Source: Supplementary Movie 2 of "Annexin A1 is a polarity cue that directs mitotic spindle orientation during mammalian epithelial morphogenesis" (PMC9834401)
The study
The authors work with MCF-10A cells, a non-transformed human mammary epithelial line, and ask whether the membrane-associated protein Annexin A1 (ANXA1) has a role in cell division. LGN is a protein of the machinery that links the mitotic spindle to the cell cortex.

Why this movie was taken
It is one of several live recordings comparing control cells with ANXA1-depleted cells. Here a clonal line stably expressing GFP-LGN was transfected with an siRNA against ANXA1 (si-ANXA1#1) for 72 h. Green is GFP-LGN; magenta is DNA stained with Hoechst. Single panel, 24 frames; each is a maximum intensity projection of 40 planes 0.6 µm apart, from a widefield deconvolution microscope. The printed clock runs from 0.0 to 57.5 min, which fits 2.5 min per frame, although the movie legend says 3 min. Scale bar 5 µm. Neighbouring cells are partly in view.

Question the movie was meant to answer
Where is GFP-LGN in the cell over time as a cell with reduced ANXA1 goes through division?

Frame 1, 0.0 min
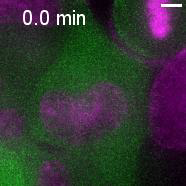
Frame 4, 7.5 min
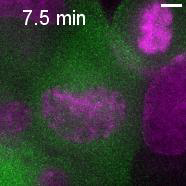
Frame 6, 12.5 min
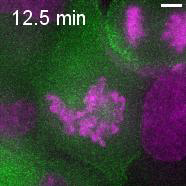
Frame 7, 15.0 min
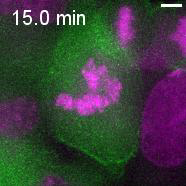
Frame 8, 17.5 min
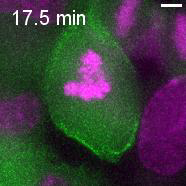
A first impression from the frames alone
Neighbour's plate also turns face-on, then divides in the imaging plane. Seen: the neighbour's DNA is a narrow bar at 0 min, broadens at 5-7.5 min, is a rounded disc at 10 min, then appears as widely separated sets at 12.5 min, the nearer one a narrow bar. Inference: its spindle probably tipped out of plane and swung back around anaphase onset. A second cell in the siRNA culture behaving like the central cell would make the tilt excursion less likely to be a one-off. Overlapping early anaphase sets could also contribute to the disc.

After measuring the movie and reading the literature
Neighbour's round DNA disc is probably early anaphase
A neighbouring cell's DNA widens from a bar to a rounded patch just before it divides, and the roundest frame is most likely the two chromosome sets beginning to part, as seen one frame before division in three of four comparison cells, rather than the spindle tipping upright and swinging back.

The decisive test cannot be run. The movie is a projection without a spindle marker, so the plate's tilt in z is unknown, and a search for two separate bands in the 10-min frame was inconclusive (7% dip, no different from the central cell's disc). What follows about stage is inference for one cell.

What is seen. The neighbour's DNA widens from 4.5 µm at 0 min to 6.7 and 6.4 µm at 5 and 7.5 min and 7.8 µm at 10 min; at 12.5 min two sets lie at least 10.5 µm apart in the image. Its top is outside the field in frames 1-3 and the far set is clipped in frame 6.

What it probably is. The rounded frame is the last before clear separation, and in that step the DNA widens and shortens together (26.6x41.9 to 33.0x35.2 px along the division axis), towards the 30-31-px sets that follow. A round plate simply tipping would not shorten. Of four cells in other movies that divide, four shorten in the corresponding step and three, one of them a control, both widen and shorten by at least 5 px. None of 16 earlier steps in those cells does so, nor any of 5 in the main movie's central cell. In control Movie 5 labelled microtubules show this stage to be in-plane anaphase. Against this, control Movie 1 hardly widens by the same mask, the central cell's own pre-separation step shortens without widening, one Movie 4 step is a near miss, and the 5-px cut-off was chosen after seeing the data. I put early anaphase at about 78%.

What remains open. The earlier widening at 5-7.5 min is not explained by a one-frame overlap. A tilt of 10-14 degrees would suffice in a simple disc model, but the widths also fall at the top of control Movie 5's metaphase range, so tilt is possible, not required.

Relation to the paper. Tilting in z after ANXA1 depletion is already a main result: about 82% of cells oscillate, none of the controls, and some traces reach roughly 60 degrees (Fig. 4f-h). Those traces keep a large tip possible here; I give it about 10%. Fixed cells average 15.37 degrees (Supp. Fig. 3). Fig. 2a prints a similar pre-separation ring in another depleted cell. Similar z rocking is reported at low cell density and after BAG3 loss. The neighbour is therefore not usable as a second example of the central cell's long disc-like phase. The original z-stack would settle it.

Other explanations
A. Large tip out of plane at 10 min, then return (the first reader's reading): about 10%. For: widening across three frames; the source paper's Fig. 4f has some depleted-cell traces reaching roughly 60 degrees or more in z (by eye), and ~82% of cells oscillate in z. Against: needs sets >=10.5 µm apart in the plane one frame later; frame 5 shortens; ordinary pre-separation frames look alike. Untested without z.
B. Frame 5 still one plate, moderately tilted or deformed: about 12%. For: the disc model gives 18-22 degrees, dip inconclusive. Against: shortening.
C. Anaphase already starting in frame 3 or 4 (a version of the best explanation): about 15%. For: weak second ridge. Against: dips of 1-3% only, no shortening yet.
D. Edge cropping and movement into the field: affects lengths in frames 1-3, not frames 4-5.
E. Repeated frames, bleaching, saturation: not supported.

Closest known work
Nearest: PMC9834401 (opened): same line, same knockdown, z oscillation measured in 3D in many cells. What is left as new: only that this unmentioned neighbour broadens before dividing, which is probably ordinary anaphase.
PMC10729819 (opened at passages): MCF-10A, ~93% of non-polarised cells oscillate in z and misorientation persists in anaphase; density, not ANXA1 knockdown, is varied.
PMC4619738 (opened at passages): BAG3-depleted HeLa, z rotations and rocking in ~53%; other gene and line.
PMC6599018 (opened at passages): TYRO3/GAK depletion in HeLa; oscillation index counts >10 degrees or plates leaving focus.
PMC4958339 (opened at passages): fly wing disc, angles vary before anaphase but divisions end in plane; other tissue.
PMC4169663 (abstract only, not opened): speculates on anaphase correction of misorientation by NuMA and dynein.

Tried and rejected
Two-band dip test: detects obvious splits (Movie 4 frame 22, 62%; Movie 5 frame 13, ~100% but inflated by background subtraction in a short window) but not Movie 1 frame 13 (0%) or Movie 3 frame 15 (3%), and frame 5 (7%) resembles the central cell's disc; not used as proof. First version failed. Single-disc tilt model depends on assumed diameter and thickness. First width comparison used fixed image axes, misleading for oblique plates; replaced by a check. Central cell's own pre-separation step (frames 16-17) shortens (42.0 to 34.5) but barely widens (34.1 to 35.2), so it does not meet the joint criterion either. Script labels in checks swap two movies: folder other5 is Supp. Movie 3 and other6 Supp. Movie 4; corrected here and in a check. LGN crescent direction was judged by eye only and is not used as evidence.

